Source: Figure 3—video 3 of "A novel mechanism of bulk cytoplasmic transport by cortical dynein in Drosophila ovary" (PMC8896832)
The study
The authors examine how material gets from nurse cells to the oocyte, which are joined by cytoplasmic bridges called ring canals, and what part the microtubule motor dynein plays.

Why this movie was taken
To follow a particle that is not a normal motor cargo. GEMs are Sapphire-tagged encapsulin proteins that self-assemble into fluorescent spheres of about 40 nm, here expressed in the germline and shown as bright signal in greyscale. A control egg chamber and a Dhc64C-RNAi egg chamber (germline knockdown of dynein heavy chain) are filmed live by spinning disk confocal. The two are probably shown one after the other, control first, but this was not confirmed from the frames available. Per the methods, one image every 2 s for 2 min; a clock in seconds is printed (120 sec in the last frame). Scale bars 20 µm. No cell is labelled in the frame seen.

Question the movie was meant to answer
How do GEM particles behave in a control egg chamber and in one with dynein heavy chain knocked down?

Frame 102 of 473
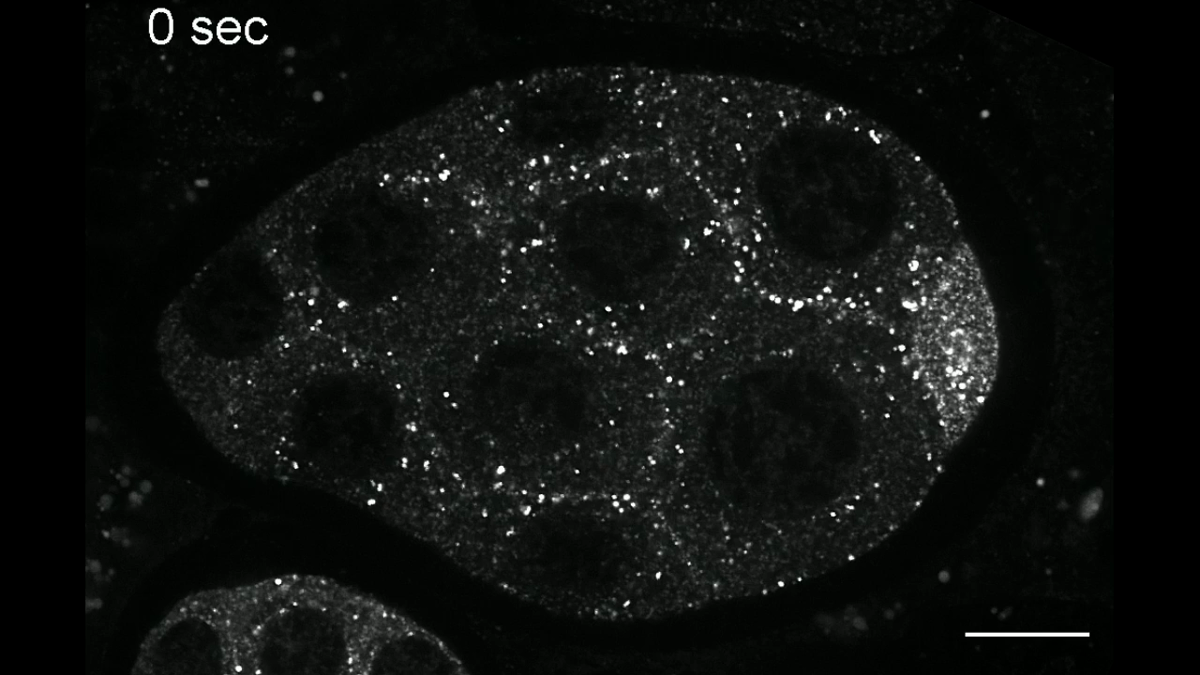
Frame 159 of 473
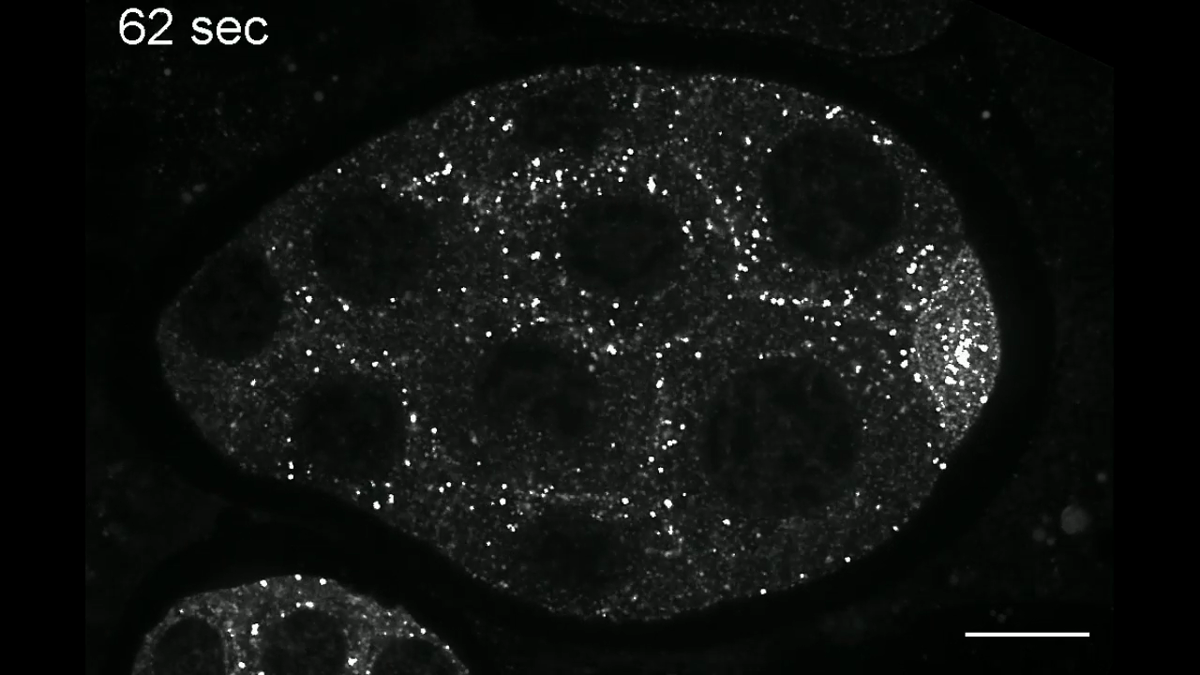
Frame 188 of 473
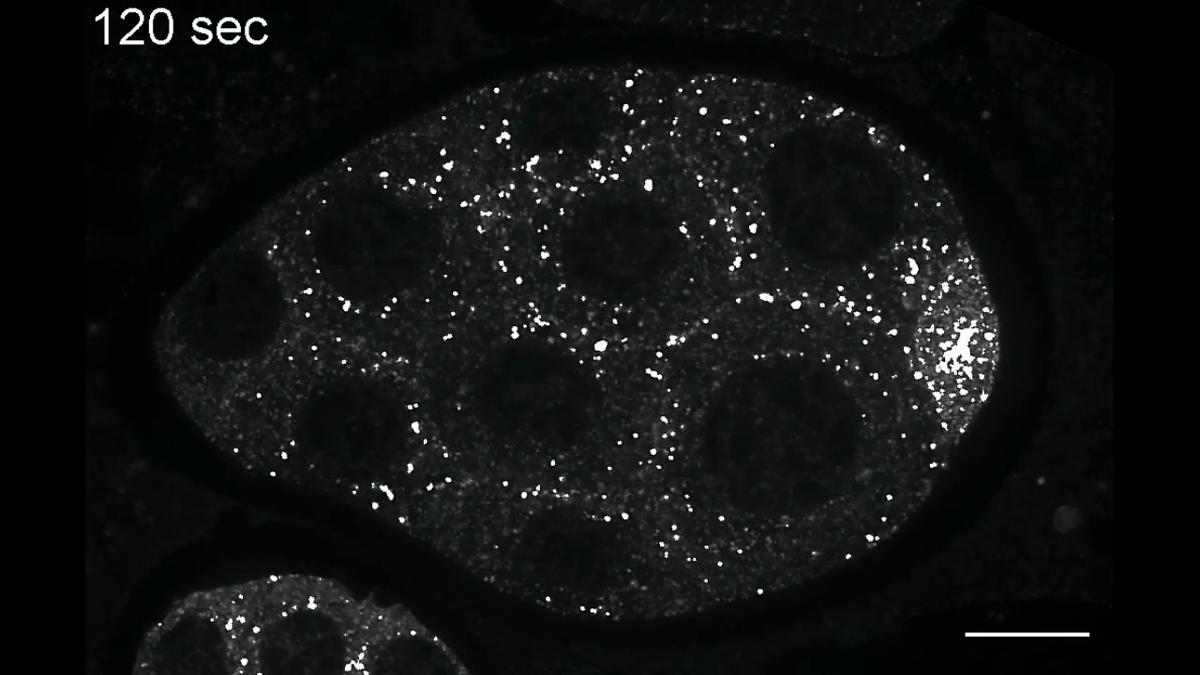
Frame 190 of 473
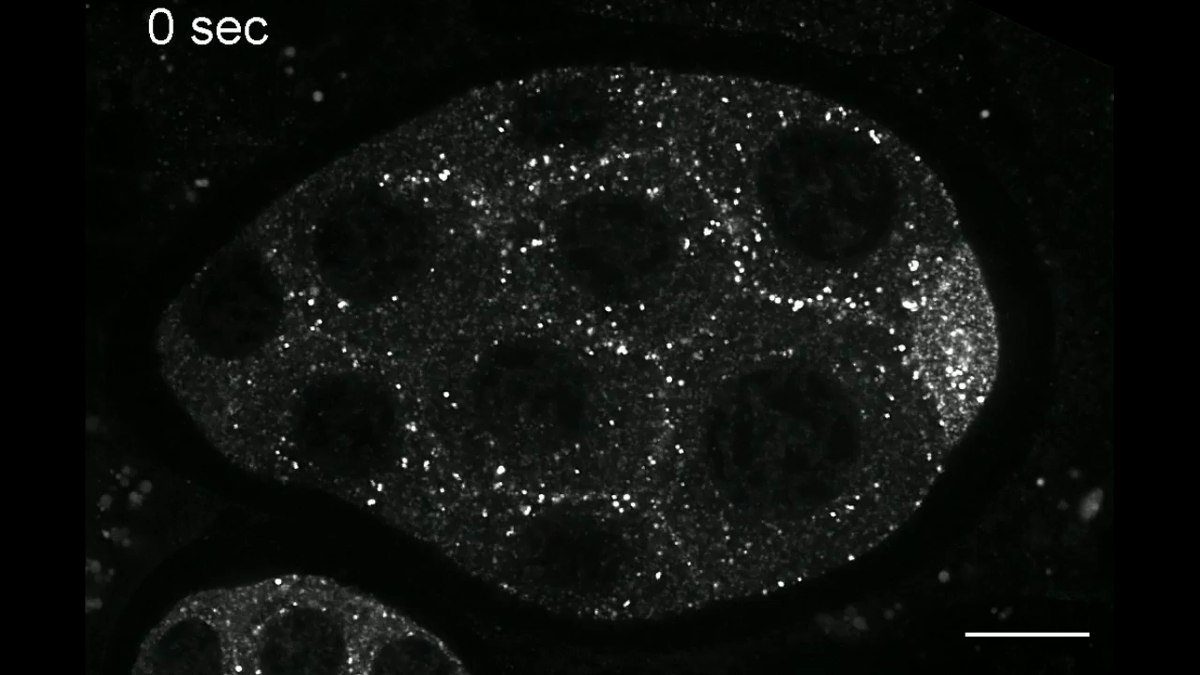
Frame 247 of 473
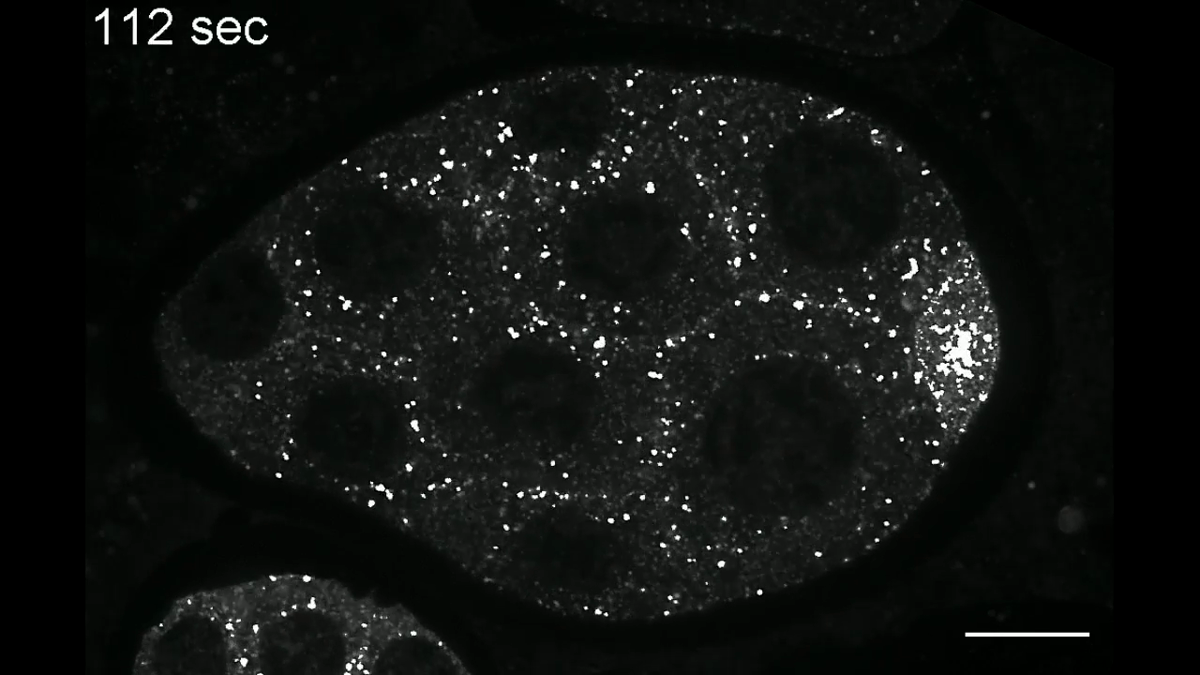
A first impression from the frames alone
The control oocyte's mass grows too fast to be a steady state, so something may have started it near the beginning of filming. Seen: the oocyte has fine speckle and modest clusters at 0 s and a dense central mass by 120 s; my earlier measurement put its largest bright patch at about 7 then 22 µm². The replay is the same recording. Inference: an oocyte gaining at this pace for hours should already have held a huge mass at 0 s. Either the mass forms and disperses in cycles, or dissection, mounting or illumination triggered it, or the focal plane moved into an existing mass. An imaging-triggered collapse of GEMs would change what the oocyte signal says about supply from nurse cells.

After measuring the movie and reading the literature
Oocyte particles look clumped by two minutes
In one filmed fly oocyte the brightest particles become packed into a single central patch about a minute into filming, but the oocyte gains no more brightness than its neighbours, no inward flow in the image plane feeds the patch, and a slight change of focus could produce the same picture, so nothing shows that filming or mounting set it off.

Not testable here: whether filming or mounting causes the mass (no unexposed oocytes) and whether focus moved (no z-stack). In-plane inflow was tested and came out negative. All claims rest on one oocyte.

GEMs are inert 40 nm particles used to show that dynein-driven flow carries even neutral material from nurse cells into the oocyte. The first reader saw the control oocyte's bright mass swell within 120 s, argued that such growth cannot be a steady state, and suggested that something started it near the beginning of filming.

A patch does form. At a fixed grey level it goes from 3 to 25 um2. Part of this is contrast: bright puncta also brighten in the nurse cells and in a separate young chamber in the corner, and that change alone accounts for the oocyte's total bright area. It does not account for the arrangement. Ranking oocyte pixels removes any monotonic display effect, and the share of the brightest tenth lying in one patch still rises from 0.23 to 0.53. None of 32 oocyte-sized nurse-cell windows changed that much. At looser cut-offs the effect is weaker.

The rest of the argument does not hold. The patch is still small at 48 s and is half grown at about 84 s, so it does not begin with filming. The oocyte's mean rises 8.6% and the nurse cells' 9.4%, so no selective import is visible, although saturated pixels could hide some. The spot was already bright at 0 s (mean rank 0.79 in the central 2 um). Patch area is therefore a poor measure of accumulated mass, and the steady-state arithmetic built on it fails.

Nor does the patch draw in material across the image plane. Flow towards it is zero within about 0.1 um/min, while the same method recovers an added 1 um/min. The innermost spot tracks moved inward at one setting but not clearly at another. The signal thus comes from short-range packing, from above or below, or from a small change of focus. Two nuclei shrink by 3-8%, which favours a focal shift; steady spot width and oocyte outline argue mildly against it.

The paper reports oocyte accumulation as one value per sample, and its time projection whitens this oocyte. The nearest work shows dynein-linked beads gathering near the nucleus of fly oocytes within minutes. What would be new is a neutral particle packing into a focus without net import, about 30% likely. Raw z-stacks of several oocytes would decide.

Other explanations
(1) Focal plane moving slightly into an existing mass, about 35%. For: patch brightens with no in-plane inflow; two nuclei shrink (383 to 354 and 390 to 380 um2). Against: spot half-width steady at 0.24-0.26 um, oocyte outline steady at 425-443 um2, lateral registration shift <=0.11 um. None of these excludes a shift of about a micron; a z-stack is needed and is not available.
(2) Contrast or display change only, about 10%. For: puncta brighten in nurse cells and neighbour; patch v nurse p99 r=0.96 (two rising series); the neighbour map reproduces 22.0 of 25.6 um2 at level 150; a region of 25.2 um2 above scaled level 100 exists at 0 s and is 25.1 at 116 s, dipping to 6.2 at 48 s. Against: the rank test. Display is therefore an amplifier, not a sufficient cause.
(3) Dynein- or microtubule-driven convergence from the wider oocyte in the plane: disfavoured by the flow test and by spot tracks beyond 2 um (2-4 um: +0.012 um/s, outward). The innermost tracks did go inward at one detection threshold (-0.021 +/-0.006 um/s, n=7) but not clearly at another (-0.006 +/-0.006, n=8).
(4) Trigger by dissection, mounting or illumination, about 3%: one oocyte, no unexposed comparison, onset at about a minute, nurse-cell spot number at scaled threshold 264 to 263. It cannot be tested here.
(5) Form-and-disperse cycles, about 2%: no dispersal within 120 s.
(6) Rapid net import: not seen; oocyte and nurse means rise equally, subject to clipping.

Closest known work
Nearest: PMC3861458 (opened in part): injected 100 nm fluorospheres in Drosophila oocytes; dynein-binding ones gather near the nucleus within minutes, some later forming aggregates >1000 um2, while control PEG beads stay spread. Same: particles gathering in a fly oocyte. Differs: beads carry a dynein linker, the site is perinuclear, and transport was shown; here the particles carry no known linker, no nucleus is seen at the patch, and no transport is seen. PMC8896832 (source, opened): dynein-dependent GEM accumulation in the oocyte, no clumping within a movie in the passages read. PMC4943857 (opened in part): oocyte centrosomes cluster near the nucleus; background only. PMC11245105 (opened in part): 50 nm GEMs in yeast; passages returned mention no imaging-induced clustering. Searches found no report of imaging-triggered GEM collapse. Left as new: at most a neutral particle packing into one focus in one oocyte plane, cause unknown.

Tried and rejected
My first reading, that the growth is mostly display, was rejected: it fails the rank test, and the nurse-cell map explains only about a quarter of the patch growth at level 150 (5.0 to 10.4 against 25.6). Single-spot brightness slopes: discarded, since the time-reversed check also rose (1.29-fold). Spot tracking is replaced by dense flow with a positive control; off-centre nulls there give up to about 0.8 um/min, which reflects a slow drift of the oocyte contents along the long axis, not convergence. A single multiplicative gain: rejected, since dark background rises from the start and puncta mainly after about 40 s. In the RNAi clip p99 falls 108 to 99 and the dark level is flat, so the contrast rise belongs to the control clip; separate scaling cannot be checked. Duplicate frames (every sixth) were removed. A check returned nothing; a check stopped part-way and was completed in a check.

